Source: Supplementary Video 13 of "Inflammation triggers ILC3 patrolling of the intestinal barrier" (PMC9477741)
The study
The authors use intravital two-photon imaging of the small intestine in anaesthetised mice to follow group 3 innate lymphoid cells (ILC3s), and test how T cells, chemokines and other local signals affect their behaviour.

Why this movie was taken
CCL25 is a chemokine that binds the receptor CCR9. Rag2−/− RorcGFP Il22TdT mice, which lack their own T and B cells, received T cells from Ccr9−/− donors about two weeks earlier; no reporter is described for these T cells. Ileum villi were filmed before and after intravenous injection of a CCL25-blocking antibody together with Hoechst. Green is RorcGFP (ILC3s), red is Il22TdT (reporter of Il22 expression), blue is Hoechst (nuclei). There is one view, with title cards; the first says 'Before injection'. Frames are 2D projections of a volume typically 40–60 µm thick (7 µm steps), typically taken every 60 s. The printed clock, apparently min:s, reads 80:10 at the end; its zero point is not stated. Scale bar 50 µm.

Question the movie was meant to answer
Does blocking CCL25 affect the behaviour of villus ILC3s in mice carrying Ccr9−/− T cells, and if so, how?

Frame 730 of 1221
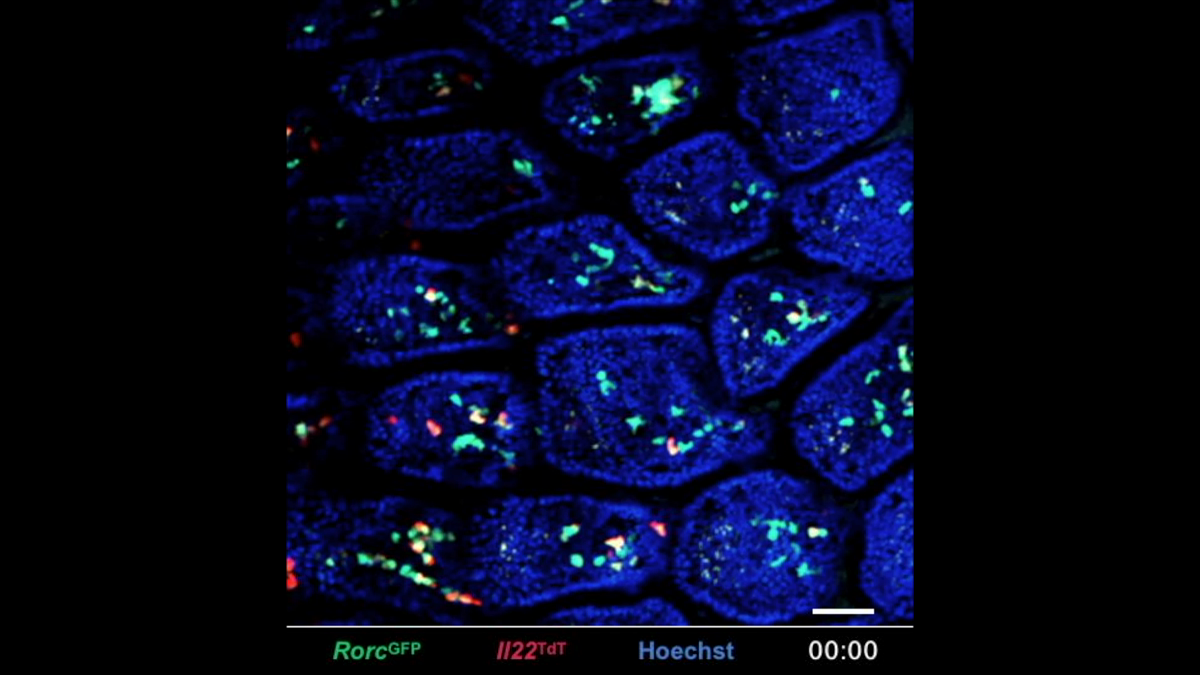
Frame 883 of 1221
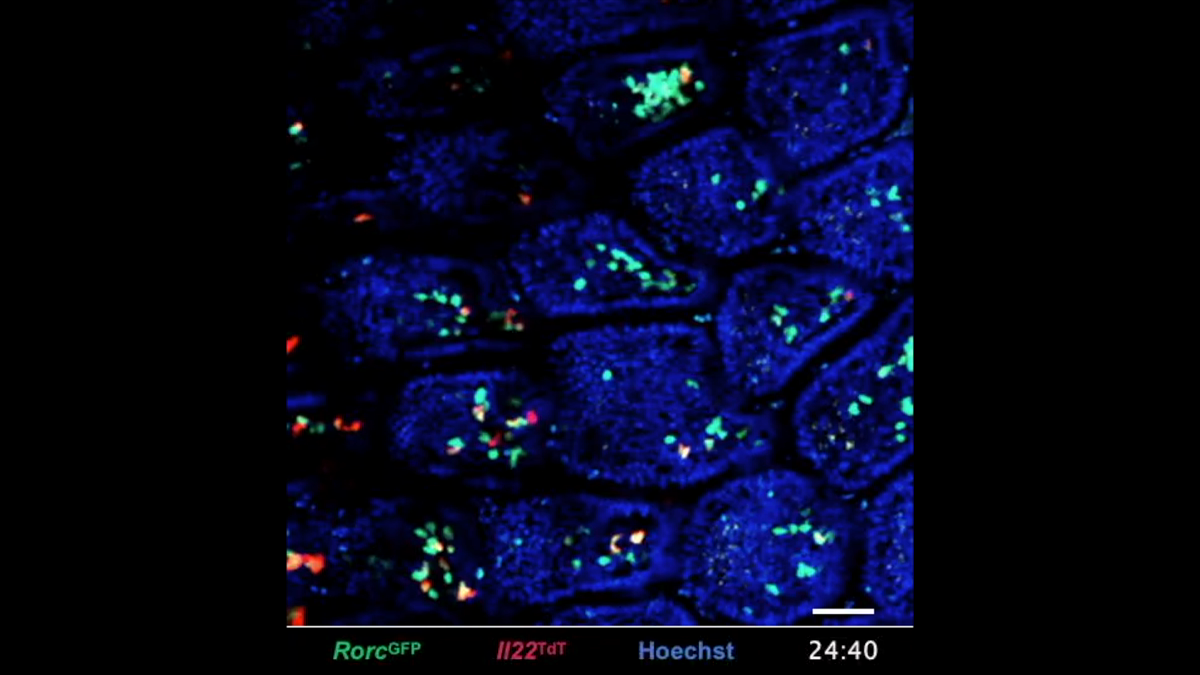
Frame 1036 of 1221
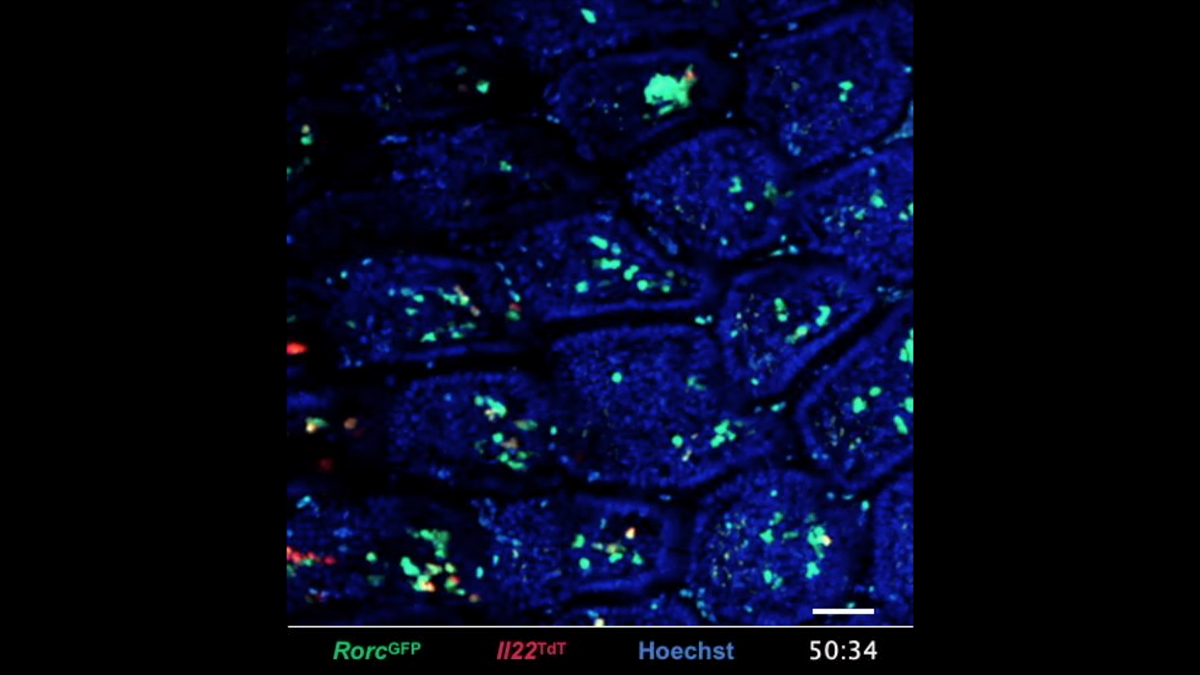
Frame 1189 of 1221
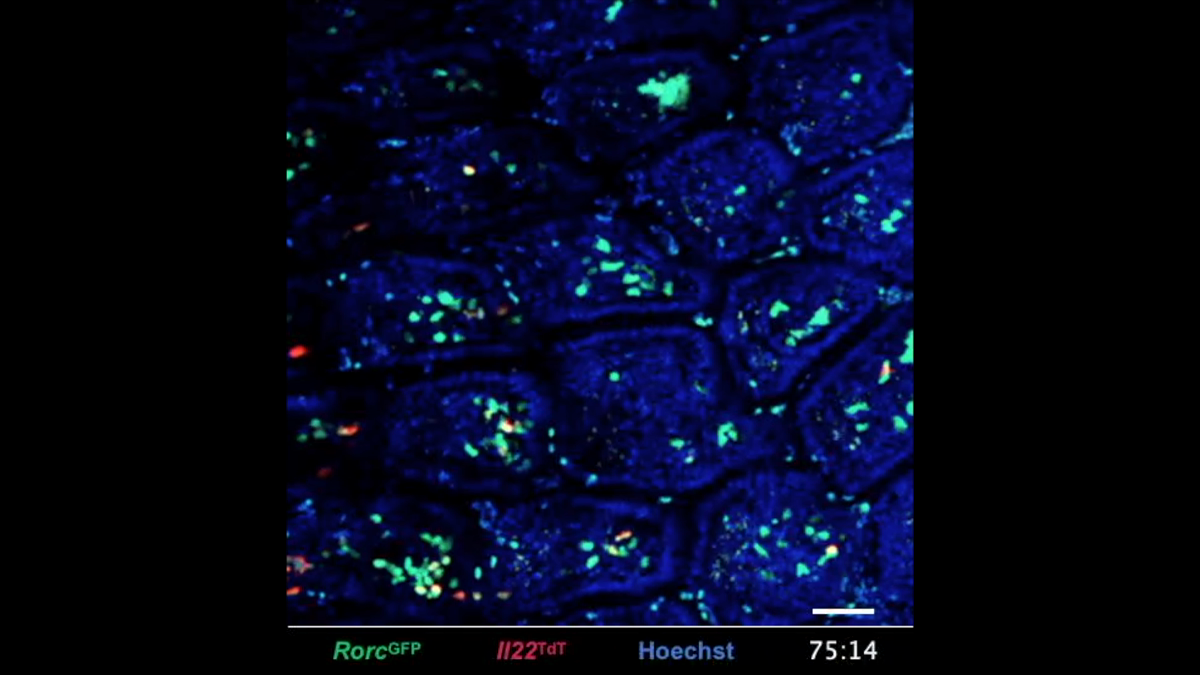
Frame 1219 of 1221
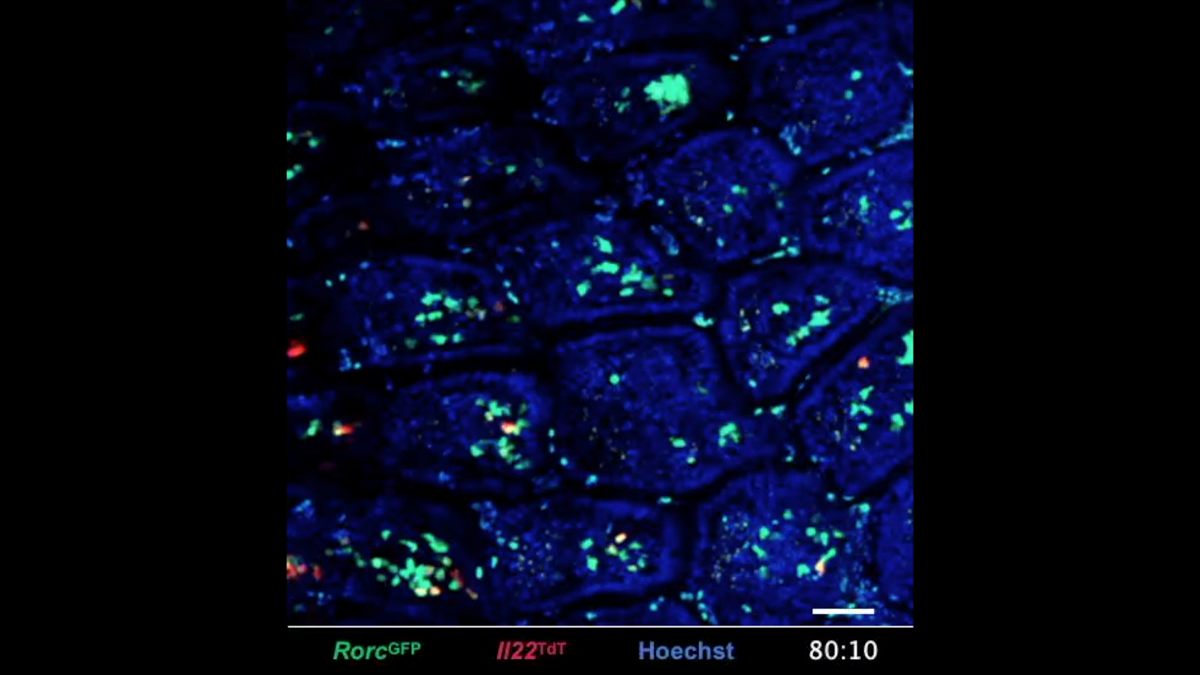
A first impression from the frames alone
Adjacent villi respond differently: one ILC3 group keeps reorganising and appears to grow under CCL25 blockade while its neighbour freezes. Seen: in the central villus the group near the narrow end and the lone round cell hardly change from about 23 to 80 min. Next to it, the lower villus group forms an arc (40:42), spreads (51:48), closes into a ring around a cell-poor centre (69:04) and scatters again. It goes from roughly eight resolvable cells early after injection to a dozen or more later; it had only about two or three at 34:32 before injection. Inference: escape from CCL25 dependence may belong to a villus rather than to random cells, for example through another local chemokine, uneven antibody delivery or residual CCL25. The ring could outline a lacteal or vessel. Depth shifts could inflate the counts.

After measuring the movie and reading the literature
Gut immune cells restart in one villus
After an antibody against the chemokine CCL25, immune cells in one of ten intestinal villi measured stopped for about 20 minutes and then began rearranging again while those next door stayed almost still, but the tissue was also shifting in depth and such local differences occur without the antibody.

The tests that would decide this, 3D tracks and labelled antibody or CCL25, cannot be run on projections, and the cell-level comparison of the two villi was not significant (p = 0.14 and 0.08). What follows is one movie with ten villi outlined.

In mice carrying Ccr9-/- T cells, blocking CCL25 slows group 3 innate lymphoid cells (ILC3s). The first reader saw a central villus freeze while the lower one kept rearranging and gained cells.

The contrast is there. Before injection the two were alike (GFP overlap over 3.7 min 0.40 and 0.43). Afterwards the central villus settled to 0.92. The lower villus did not simply keep going: it slowed at 13-33 min (60% of blobs retained within 3 µm after 7.4 min), restarted (31-33% at 33-65 min), then slowed again (54%). The restart precedes an all-field jump at about 40 min and is visible frame by frame. Such a fall of 20 points or more occurs in 1 of 10 villi; a second falls 19. The arc and ring are visible; nothing labels a lacteal or vessel.

The growth is not secure. GFP area rises from 1531 to 1830 pixels, while the peak count includes small spots; another villus swung from 12.4 to 1.8 peaks before any antibody. Nuclear texture changes most in the lower villus of five measured, and its speckles increase as cells appear. The authors' own counts per villus show no change in mean.

Escape from CCL25 dependence as a property of a villus is not supported. Speeds do differ between villi (eta2 0.26 v 0.05 for shuffled labels), but local clustering of speed is present in 7 of 8 segments without blockade, and in this movie it was 0.31 before and 0.31-0.36 after. The lower villus is mid-range and slowed, 1.0 µm/min late against 2.3 before. Against my reading: tile-to-tile spread is larger here than in Video 10 (although like isotype), cell-to-cell spread rose after blockade (as after isotype), and one isotype movie had no clustering before injection. My tracks also slow under isotype where the paper reports none, so they are approximate.

I favour local variation in motility seen through uneven slowing and shifting depth. Fig. 5f pools cells and contains the residual movers; I found no villus-level motility there. The source is the only paper opened; four searches found no other of this kind.

What is left is one villus that stopped and restarted, not seen in 22 tiles of Video 10. Its cause is untested.

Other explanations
A. Villus-level partial escape from CCL25 blockade (other chemokine, uneven antibody, residual CCL25): about 15%. For: one neighbour froze and the other restarted; the two were alike before; tile spread exceeds Video 10. Against: 1 of 10 villi in one movie, 0 of 22 tiles in Video 10; clustering barely above its pre-injection value and equal to one isotype segment. No antibody or CCL25 label: mechanism untested.
B. Depth or focus change alone, with no real difference in motility: about 10%. For: nuclear texture and speckle change; counts swing before drug; cell-level test not significant. Against: movement is continuous frame to frame; short-lag Hoechst overlap stays high as GFP overlap drops.
C. Local event (mechanical, vascular, cell entry): about 5%. For: new small blue-green spots between villi from about 40 min. Against: they also surround the frozen villus.
Ring around a lacteal or vessel: cannot tell; neither is labelled.

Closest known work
PMC9477741 (source; opened, selected passages and figures): same experiment; average slowing of villus ILC3s by anti-CCL25 with pooled per-cell spread, and a per-villus count plot in the peer-review file. Left as new: only that 1 of 10 villi in Video 13 stopped and restarted beside a villus that stayed arrested.
No other paper was opened. Search results seen only as titles and openings: PMC13533461, PMC8853713, PMC10189005, PMC9669707 (gut lymphocyte localisation, Ccl25 area in medaka, gamma-delta IEL migration, stromal niches); none shows ILC3 motility villus by villus in its opening. Four searches found no other paper imaging villus ILC3 motility; novelty beyond that is untested.

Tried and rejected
Speed-clustering script with drift correction returned no output; rerun without drift correction, so regional drift can add to clustering in every segment. These two calls and a check use 50 µm neighbourhoods or 107 µm tiles, not outlined villi, outside this movie. Tile search for a later fall in retention of more than 0.2: 2 of 16 tiles here (one over the right part of the lower villus, 0.61, 0.66, 0.39, 0.49, 0.55; one over the midL villus), 0 of 22 in Video 10, 0 of 6 and 2 of 8 in isotype; so a later rise in motion is not special to blockade, although the isotype tiles show a mostly gradual fall in retention. Overall retention rose to 0.66 here and 0.67 in Video 10 against 0.42-0.45 with isotype, so the measure does find the known drug effect. Raw peak counts rejected as evidence of recruitment. Video 9 (combined isotype) not opened.

